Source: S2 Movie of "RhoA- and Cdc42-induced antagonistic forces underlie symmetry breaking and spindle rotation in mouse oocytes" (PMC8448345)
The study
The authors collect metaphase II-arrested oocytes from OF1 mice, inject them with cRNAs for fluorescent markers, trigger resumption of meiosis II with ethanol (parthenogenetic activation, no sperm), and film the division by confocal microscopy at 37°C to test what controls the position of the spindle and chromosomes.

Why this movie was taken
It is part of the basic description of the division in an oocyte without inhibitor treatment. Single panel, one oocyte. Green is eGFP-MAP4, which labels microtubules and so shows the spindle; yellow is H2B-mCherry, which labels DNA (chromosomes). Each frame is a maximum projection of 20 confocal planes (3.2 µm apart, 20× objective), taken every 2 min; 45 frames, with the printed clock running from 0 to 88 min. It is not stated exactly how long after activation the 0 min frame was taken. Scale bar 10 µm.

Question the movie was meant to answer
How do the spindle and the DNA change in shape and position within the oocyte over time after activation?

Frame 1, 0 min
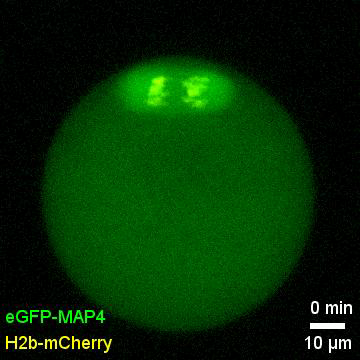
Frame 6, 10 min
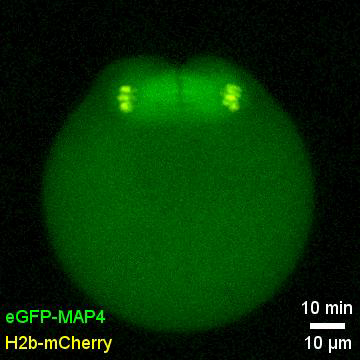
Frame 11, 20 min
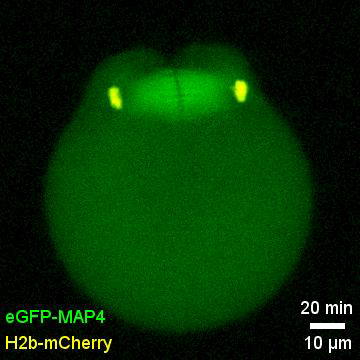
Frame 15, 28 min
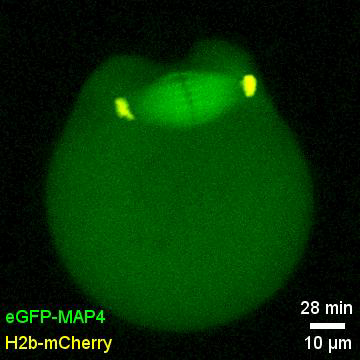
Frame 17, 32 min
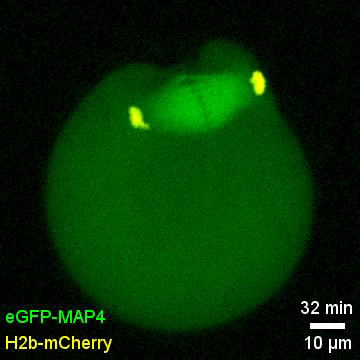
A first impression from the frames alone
The midzone leans in the direction of the coming rotation before the chromatid axis turns. Frames: at about 10 min the line joining the H2B sets is still flat (near 0°). The dark midzone line already seems tilted by several degrees, with its furrow end displaced toward the set that will be retained. This is the direction it later turns with the whole spindle. The chromatid axis shows a first 1-2° only at about 14 min and 3-4° at 20-22 min, and the midzone stays ahead at 30-32 min. Inference: the cue that breaks symmetry may act first on the central spindle, for example by uneven furrow contact shearing the overlap, with the chromatids following. Projected tilt or a midzone that was slightly oblique from the start could also explain it.

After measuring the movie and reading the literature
Spindle middle sits slightly askew before the turn
In one dividing mouse egg the dark line across the spindle's middle leans about 5 degrees in the direction of the later turn, but the lean shows no clear start, and in the one other egg with a labelled spindle the middle did not turn ahead of the chromosomes before a drug was added.

The claim did not pass its main test. The spindle middle in this egg is askew, but it cannot be shown to tilt before the chromatids, and three needed tests (3D angle, many oocytes, prediction beyond cluster position) cannot be run on these movies.

When a mouse egg finishes meiosis II its spindle lies parallel to the cortex, a furrow dents the membrane over its middle, and the spindle turns so that one chromatid set is expelled. The first reader saw the dark midzone line lean before the chromatid axis did.

The lean is seen in this oocyte. It is positive in 7 of 7 frames from 6 to 12, mean 5.0 deg (SD 1.8), with the furrow end toward the retained set. Inserted test lines were recovered to within about a degree. The axis is within 2 deg of flat to frame 9, as the reader said.

The order is not shown. The lean reads 9 and 8 deg in frames 3-4, 0 in frame 5, and has no trend over frames 3-12. A constant offset always looks like a lead. The retained chromatid plate swings through -8 to +17 deg over the same frames and exceeds the midzone lean from frame 9; the furrow notch shifts toward the retained side, and the protrusions differ clearly by frame 12. Some evidence goes the other way: at frame 6 the midzone leans 7 deg while plate, notch and protrusions show no matching change, and averaged leans are somewhat lower in frames 4-6.

In S9, the only other MAP4 movie, before the drug, the axis first tilts to -12 deg, away from the eventual direction, and the midzone follows to -8 or -9 deg. The relative lean is 0-5 deg with the matching sign. So the midzone leads in 0 of 1 decidable other oocytes. S1 brightfield gives readings ahead of the axis in 5 early frames, but the fit is unstable. The relative sign agrees in 3 of 3 oocytes, too few and too small to count as prediction.

The source paper was not found to measure midzone angle. It shows that early chromatid position is biased in 76.4% of 70 oocytes and names imperfect centring of the central spindle or ingression as possible noise. PMC3179692 ties a midzone-induced unilateral furrow to rotation. What remains new is one measured lean; its cause is untested. Inference: it is one more expression of early asymmetry. Out-of-plane projection remains possible.

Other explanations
(1) The midzone breaks symmetry first, sheared by uneven furrow contact (about 15%). For: lean at frames 6-7 while the axis is flat and the other cues are still small; furrow-side bend in frames 9-13; S1 ridge fits ahead of the axis in frames 14-18; in S9 frames 2-4 the midzone is at +2 to +3 deg, the eventual direction. Against: lean already 8-9 deg in frames 3-4; S9 midzone is at -2 to -9 deg at 8-20 min, opposite to the outcome, and the relative lean falls from 4 to 2 deg as the axis swings back in frames 9-11. (2) Projection of an out-of-plane spindle or curved midzone (about 20%). For: no z data; maximum projection of 3.2 um planes; the early axis depends on threshold in frames 3-4. Against: sign steady for over 20 min, which does not exclude it. (3) Measurement noise or display artefact (about 5%). Against: injection test, non-zero mean, visible by eye.

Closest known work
Nearest, opened: PMC8448345, the source. Same: early asymmetry biases rotation direction; off-centre central spindle or furrow named as possible noise. Left as new: only a measured midzone lean of about 5 deg in 1 oocyte; prediction is not shown. PMC3179692 (opened at passages): the anaphase II midzone induces a unilateral furrow that, with cap protrusion, rotates the spindle; no early midzone tilt in the passages read. PMC4949487 (opened at passages): in HeLa, furrow asymmetry and spindle tilt go together, tilt precedes ingression and is judged not to be furrow pushing; it measures the DNA axis. Wang et al. 2020 Sci Adv, cited by the source, was not found in the searches and not read. PMC7341875 seen as abstract only.

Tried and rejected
Tests that the claim needs but could not be run: 3D midzone plane (no z-stacks), many oocytes with a midzone marker (only 2 MAP4 movies), and prediction beyond cluster distance. The logistic fit gave an onset at -8 min, outside the movie, and was dropped. S1 edge fits jumped between +14 and -20 deg; ridge fits gave 15, 13, 7, 6, 8 deg in frames 14-18 with axis 0.8-4.5, at scores 0.4-0.8, then -8 in frame 19; these favour a lead but are too unstable to use. From frame 22 the S1 ridge is within about 4 deg of the axis. The first S9 script failed. S9 MAP4 is near saturation and the line faint (score 0.01-0.04) in frames 7-13. Leans of 7-15 deg in S9 frames 17-24 run ahead of the axis, but nocodazole was added at 22 min and the left set detaches, so they were excluded. S9 plate angles depend on threshold in part and were not used. In the main movie, plate angles at the highest threshold fail in frame 3 (-79 deg).

